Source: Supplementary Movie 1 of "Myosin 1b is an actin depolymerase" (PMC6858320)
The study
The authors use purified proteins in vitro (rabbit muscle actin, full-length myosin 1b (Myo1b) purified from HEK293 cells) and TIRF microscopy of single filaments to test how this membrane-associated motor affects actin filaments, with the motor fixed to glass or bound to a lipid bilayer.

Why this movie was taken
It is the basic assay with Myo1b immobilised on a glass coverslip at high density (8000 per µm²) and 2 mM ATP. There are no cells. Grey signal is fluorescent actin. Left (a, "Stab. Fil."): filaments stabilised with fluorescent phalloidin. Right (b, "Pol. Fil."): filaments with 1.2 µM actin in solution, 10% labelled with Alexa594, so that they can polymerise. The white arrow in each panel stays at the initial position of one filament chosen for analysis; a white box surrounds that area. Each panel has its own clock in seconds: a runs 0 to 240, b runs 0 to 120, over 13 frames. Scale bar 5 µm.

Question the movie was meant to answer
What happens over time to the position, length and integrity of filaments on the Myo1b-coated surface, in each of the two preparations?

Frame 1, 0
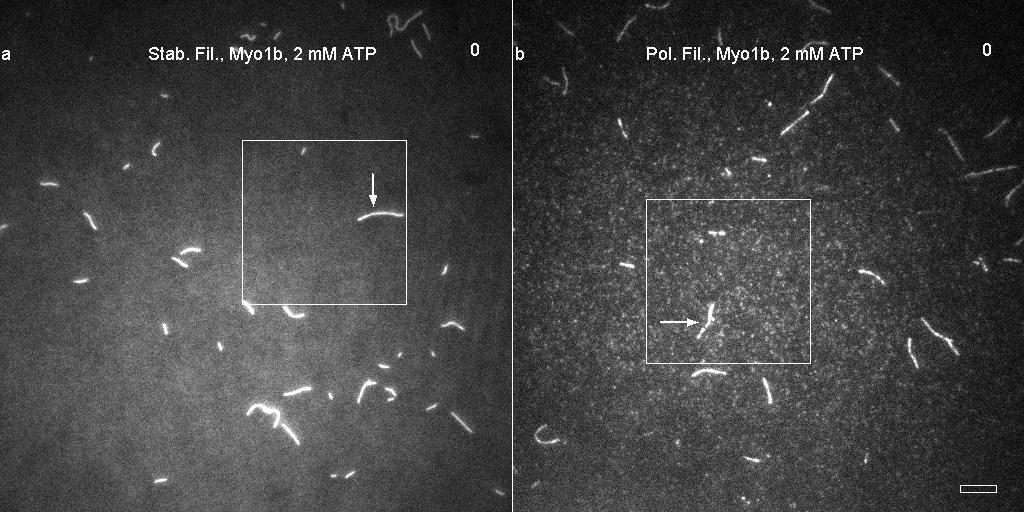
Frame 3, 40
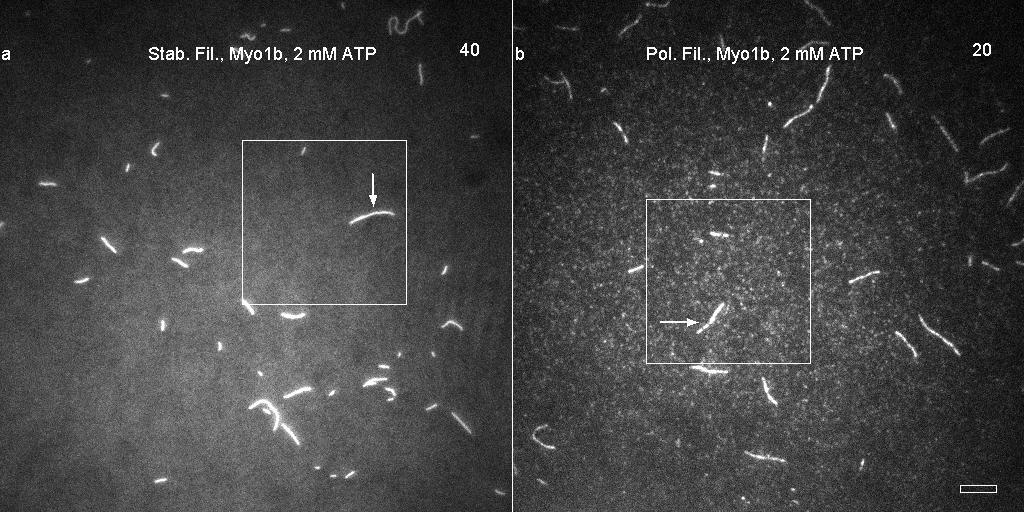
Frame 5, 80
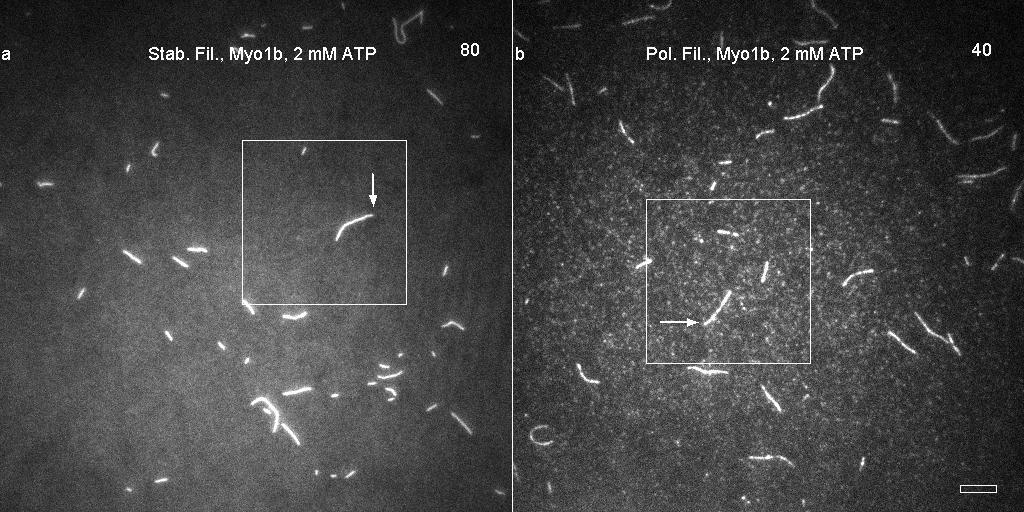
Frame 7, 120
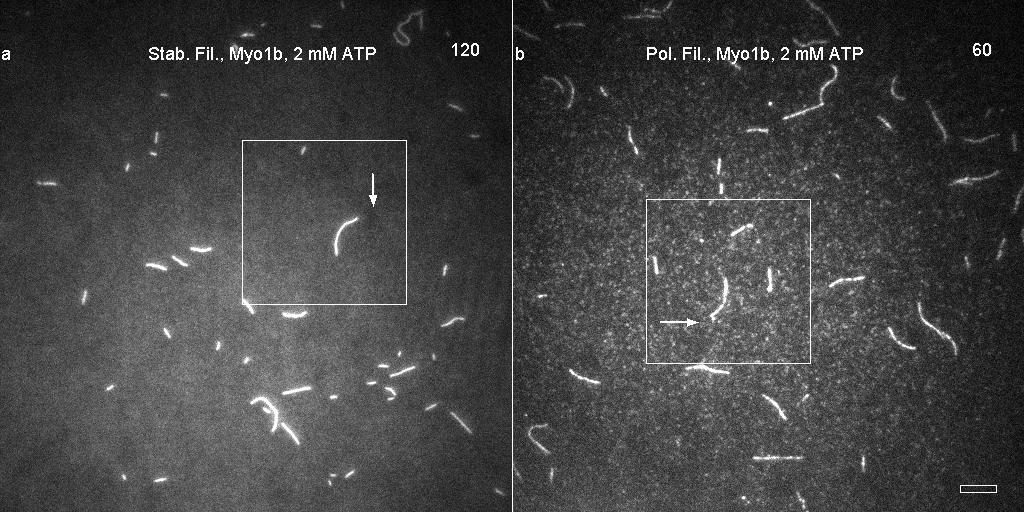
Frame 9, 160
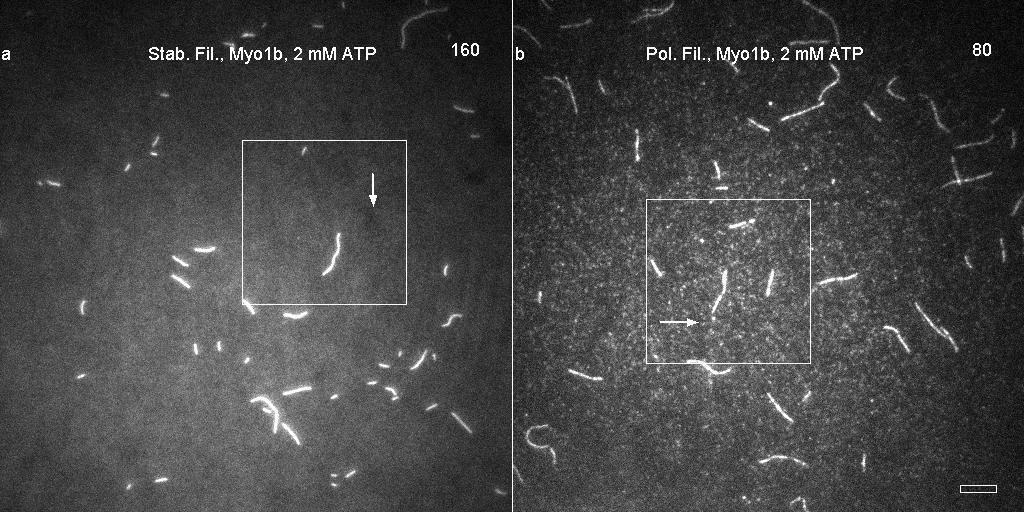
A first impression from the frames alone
Gliding filaments add actin at the trailing end, but more slowly than a free barbed end should. Seen: the chosen filament lengthens from about 5.3 to 6.5-7 µm over 120 s (about 12 nm/s). Neighbours gain about 12-23 nm/s. Label marks keep their distance from the leading end while the trailing end moves away from them. Known: a free barbed end at 1.2 µM actin should add about 34 nm/s, and fixed barbed-end-directed motors push filaments pointed end first. Inference: Myo1b strokes near the trailing barbed end may slow subunit addition or speed subunit loss. That would make this motor a regulator of assembly as well as a transporter. No motor-free control is in this movie, and the active monomer concentration could be lower than stated.

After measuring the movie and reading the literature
Myosin-pushed actin filaments grow slowly at the rear
Actin filaments pushed along glass by myosin 1b lengthen at their rear end more slowly than the stated actin concentration predicts; the source paper's main result is that this motor speeds subunit loss at that end, but this movie, which has no motor-free control, cannot show the cause.

Actin filaments grow fastest at their barbed end. A fixed myosin that walks towards that end pushes the filament pointed end first, so the barbed end trails. The first reader saw gliding filaments lengthen at the trailing end, more slowly than expected, and proposed that Myo1b restrains growth there. The movie cannot test that cause: it has no motor-free control at 1.2 µM.

The observation holds. The chosen filament lengthened from 5.5 to 7.0 µm in 120 s, 12.6±2.6 nm/s, or 12-17 nm/s depending on threshold. All 18 of 18 clean filaments grew, median 14.6 nm/s; stabilised filaments did not change. In 10 of 13 movers the label stayed in register with the leading end and not the trailing end; three were uninformative.

The slow rate does not by itself implicate the motor. The paper's constants predict 31.5 nm/s without myosin and 24.7 with Myo1b, and the median falls below both. It matches 0.84 µM actin with the Myo1b constants or 0.62 µM with no motor effect, and is not distinguishable from motor-free filaments at 0.6 µM (p=0.09). The reader's caution about active monomer was well placed.

Other movies supply a control. At a common stated 0.6 µM, filaments without Myo1b, with bulk Myo1b or with inactivated Myo1b grew at 13.4, 12.4 and 12.7 nm/s. On active surface Myo1b they grew at 9.0 (0.2 mM ATP), 7.9 (low density) and 1.9 (2 mM ATP, a crowded field where monomer depletion may add). Each panel is one field, so this is consistent support, not independent replication.

This is the paper's headline: more barbed-end loss with unchanged addition, with this very filament plotted in Fig S1a. A 2020 paper from the same group reports the slowing with Arp2/3.

Results against: in Movie 7, without free actin, the Myo1b filaments I could track barely shortened (17 tracks, median -0.8 nm/s), unlike the plotted example, and myosin II could not be tracked. Fig S1a plots about 3.1 µm of growth, whereas the movie shows about 1.4-2.4 µm; pixel scale explains only 17%. Growth did not follow sliding speed within 4 fields, but numbers are small. The finding is real and already published; its mechanism is untested here.

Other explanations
(a) Low active monomer alone, no motor effect needed in this movie: about 25%. For: no control at 1.2 µM, implied 0.62 µM is plausible, rate falls even below the paper's Myo1b line. Against: Movie 3 at matched stated concentration (3 of 3 panels slower), but concentrations there are also only stated.
(b) Slowed addition (kon) rather than faster loss: about 5%. Against: parallel slopes of Fig 2d. For: my Movie 7 tracks show little extra loss.
(c) Measurement artefact (dim 10%-label tails, threshold, bleaching, pixel scale) as whole cause: under 5%. Thresholds move the chosen filament 12-17 nm/s and scale 17%; stabilised filaments read about zero; controls match Table S2.
(d) Growing end is the pointed end: about 1%. Growth is at the trailing end, marked barbed in Fig S1a.
(e) Slowing set by each filament's own sliding speed: not seen within fields, but underpowered; a stuck filament may still feel motors.

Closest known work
Nearest: PMC6858320 (source, opened): same motor, assay, movie and conclusion with controls; it assigns the effect to faster loss where the first reader left addition and loss open. PMC7522023 (opened by passages): same group; Myo1b lowers growth from 7.37 to 5.32 su/s in the branched-actin (Arp2/3) assay. Its reference list has Haviv 2008, titled as myosin II acting as an actin depolymerisation agent (title only, not opened). Left as new: nothing established; only an underpowered lack of correlation between sliding and growth.

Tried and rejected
First ridge tracing picked up speckle and overlays; replaced by an elongated line filter. Axial end speeds were unreliable on turning filaments, so sliding was retested with centroid speed: no correlation. Movie 7: 17 clean Myo1b tracks, median -0.8 nm/s, range -11.5 to 1.5; motor-free panel gave 5 mobile filaments, median -1.2, so no motor difference was shown; capping or residual monomer not excluded; large jumps in other tracks look like crossings or linking errors. Movie 6 myosin II: tracks too noisy. Movie 3c is crowded and grows at 1.9 nm/s against 8.0 predicted, so monomer depletion may contribute.

